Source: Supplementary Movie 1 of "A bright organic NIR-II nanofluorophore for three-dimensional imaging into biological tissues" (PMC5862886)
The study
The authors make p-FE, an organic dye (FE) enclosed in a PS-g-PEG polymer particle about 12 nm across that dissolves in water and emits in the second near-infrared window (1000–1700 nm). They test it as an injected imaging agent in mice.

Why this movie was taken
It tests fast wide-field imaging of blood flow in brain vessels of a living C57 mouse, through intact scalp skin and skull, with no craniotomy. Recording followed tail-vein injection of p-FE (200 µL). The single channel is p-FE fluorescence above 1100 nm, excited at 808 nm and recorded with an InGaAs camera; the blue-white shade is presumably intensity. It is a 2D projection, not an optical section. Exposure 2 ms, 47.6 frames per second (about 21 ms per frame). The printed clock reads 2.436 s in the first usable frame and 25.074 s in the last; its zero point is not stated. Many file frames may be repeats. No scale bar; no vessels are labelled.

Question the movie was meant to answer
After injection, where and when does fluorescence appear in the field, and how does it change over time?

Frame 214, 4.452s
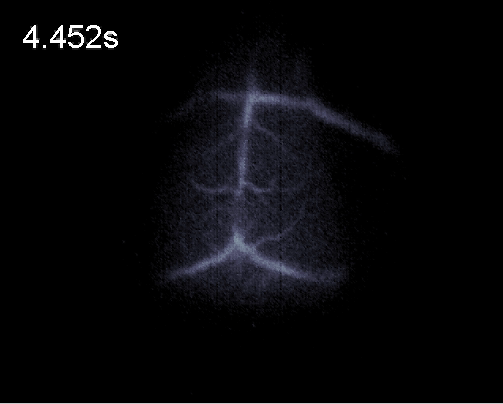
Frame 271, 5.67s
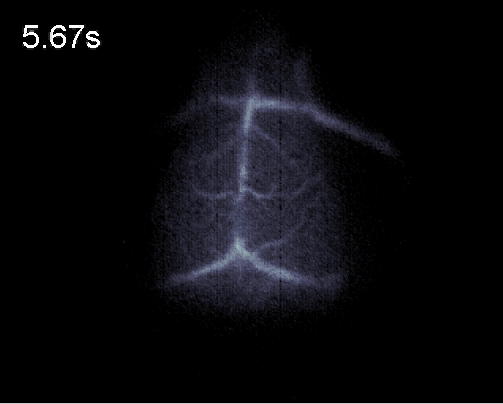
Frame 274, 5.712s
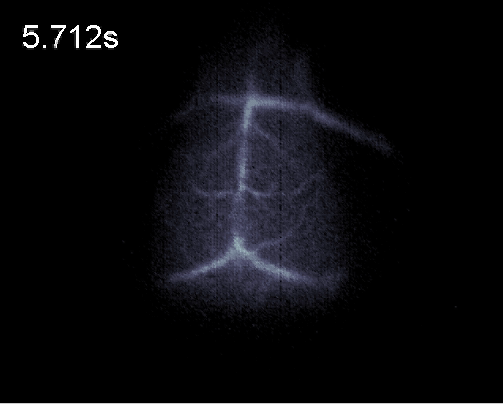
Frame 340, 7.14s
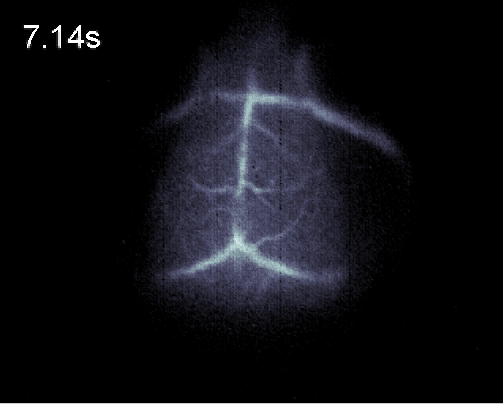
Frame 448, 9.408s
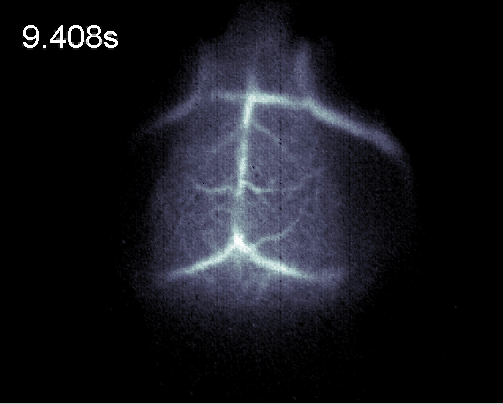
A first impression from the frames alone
One side of the head fills first in every extracranial pair, while the paired brain sinuses fill together. Seen: the side with the brighter rostral lateral vein leads at each level. Its rostral lateral vein is clear by about 3 s, but its partner only by about 6-7 s. Its caudal-edge vessel shows from about 13.5-14 s, its partner from about 16.6 s. Its thin ear or neck vessel is faint from about 14 s, with the counterpart traceable only near 20-21 s. The two transverse sinuses appear together and stay similar. The notes treat only the rostral pair as unequal. Inference: a lag shared by several separate extracranial beds, but not by the brain, suggests something affecting one whole side, such as external carotid inflow, compression by a holder, local skin temperature or venous outflow. A strong rival is head roll: the leading side extends farther from the midline in the view, so its vessels may be better lit, less foreshortened and quicker to cross the display floor.

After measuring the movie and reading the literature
Paired front-of-head veins may carry different blood
In one mouse, the large vein at the front of the head on one side fills about four seconds before its partner and then fades as the brain's sinuses do, which suggests it carries more blood from the brain, while the other vessel pairs do not show one consistent one-sided delay.

The claim needs three tests that this record cannot give: raw intensities, a second animal and a head-roll repeat. None of the other three movies shows a head bolus. A test I first relied on also failed: raw-curve fits could not detect a 2 s lag added to caudal vessels, so I no longer use them to argue that those vessels fill together.

The reader saw every extracranial pair fill first on one side. As display order this is right. As filling time it is not general. With flanking tissue subtracted and each vessel scaled to its own late level, image-left is later in five of nine pairs (rostral, caudal edge, ear, one lateral branch, front scalp) and level or earlier in four (snout, node, descending, second lateral branch). A real 2 s lag would have appeared as 1.05-2.10 s in those four. The transverse sinuses agree (-0.21 s). One cause delaying a whole side is therefore unlikely, although separate local delays are not excluded. The ear vessel is too dim to judge; the caudal-edge partners have different shapes; the scalp and lateral-branch regions may overlap brain veins.

The rostral lateral pair, one of one in one mouse, is the strong case. Right leads by about 3.8 s near the midline and 5.6 s farther out. Right then falls after about 12 s, as the sinuses do (contrast 0.80-0.82), while left holds or rises (1.07-1.23). A fixed brightness factor and floor cannot do both. Dye with brain timing is continuous from the sagittal sinus into the right vein.

The likely cause, inferred not seen, is unequal forward drainage. Known anatomy provides the route: the rostral rhinal vein joins the superficial temporal vein, which begins at the angular and supraorbital veins (PMC4466257). The amount is uncertain: across 30 reference choices the sinus share is 0.28-0.86 right and 0-0.57 left. Against it, the left rhinal limb fills almost in step with the right (0.34 s) and also fades, so some sinus blood goes left; late-filling skin may add to the left signal. Pose or compression could produce the same picture.

The paper's text reports only flow-front speeds. Fig. 2a,b and Supp. Fig. 7 show the static asymmetry; the head in Fig. 3a looks more even. What is new is only the timing difference in one mouse on a known route. Repeats in several mice, rolled each way, would decide.

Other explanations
Display floor plus head roll/uneven lighting. For: left is dimmer in most extracranial pairs, outline asymmetric, ear fitted without lag (residual 0.019 with or without). Against: a 10% floor gives 0.8 s for caudal edge and 0.6 s for the lateral branch, less than the 2.1 and 3.2 s measured; it cannot make one rostral vein fall while the other rises. About 0.5 for ear and part of caudal edge; 0.15 for rostral. My first, raw-curve support for this in caudal pairs is withdrawn: in the known-lag control adding 2 s to the left ridge barely changed those raw fits, because they are mostly brain glow.

Whole-side delay (carotid inflow, compression, temperature). For: 5 of 9 pairs late on the left. Against: 4 of 9 are not, including node, descending and snout, in which a 2 s lag would have shown as 1.05-2.10 s. About 0.1.

Several separate local delays on the left (rostral, caudal edge, lateral branch): about 0.25, not excluded.

Late-filling skin over the left rostral vein: flanks do rise late, but flank-subtracted curves still differ. About 0.2.

Unlike partners: one thick right caudal-edge vessel against two thin left ones; right front-scalp and lateral-branch ROIs already have 5-9% contrast at 3-5 s, so a brain vein may overlap. About 0.4 for these pairs.

Pose or nose-cone compression of the left rostral outflow: untestable here, 0.2.

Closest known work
Nearest: PMC4466257 (opened passages), mouse head veins by MRA, micro-CT and ultrasound in ten C57 mice. Same: rostral rhinal veins join the anterior sagittal sinus to the superficial temporal vein, which begins at the angular and supraorbital veins; forward flow in the anterior sinus is suggested; minor left-right calibre asymmetry noted. Left as new: bolus timing in one mouse suggesting that the two sides carry different mixes. 
PMC10944460 (opened passages): two streams from the sagittal sinus into left and right rostral rhinal veins; no one-sided dominance in passages read. 
PMC3485229 (opened passages): dye arrival and rise maps separating cerebral from extracerebral signal; no rostral vein pair in passages read. 
PMC12021043 (opened passages): time-course NIR-II brain perfusion; pair not compared in passages read. 
PMC3654179 (abstract only): human side dominance of sagittal-sinus drainage, at the back of the head.

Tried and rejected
Raw-curve gain-plus-floor fits as evidence of no lag in caudal edge, node, descending and lateral branches: rejected after the known-lag control failed there; the same test does see the rostral lag. Plain least-squares lag fits: superseded. Fixed-threshold onsets: show visibility, not filling. Gaussian ridge fits: degenerate for wide vessels (transverse sinus -1.5 to +15.7 s; rostral near 2.2 [-2.0,4.1], unresolved); they gave rostral far +4.2 [3.7,4.9], caudal edge +2.0 [1.1,2.8], ear +2.9 [1.9,3.6], lateral branch +2.4 [1.0,3.8], snout -2.0 [-3.0,-1.1], node -0.9 [-1.4,-0.1], descending +0.4 [-0.3,1.3], second lateral branch -0.7 [-1.9,0.2]. Lag fits on flank-subtracted curves agree for rostral (3.5-4.0 s), but give caudal edge 3.0, lateral branch 3.3, front scalp 3.1, descending -1.4 s. Snout is contradictory: raw half-rise +1.9 s, flank-subtracted 0.04, ridge -2.0. Single sinus-share figure: replaced by its range.

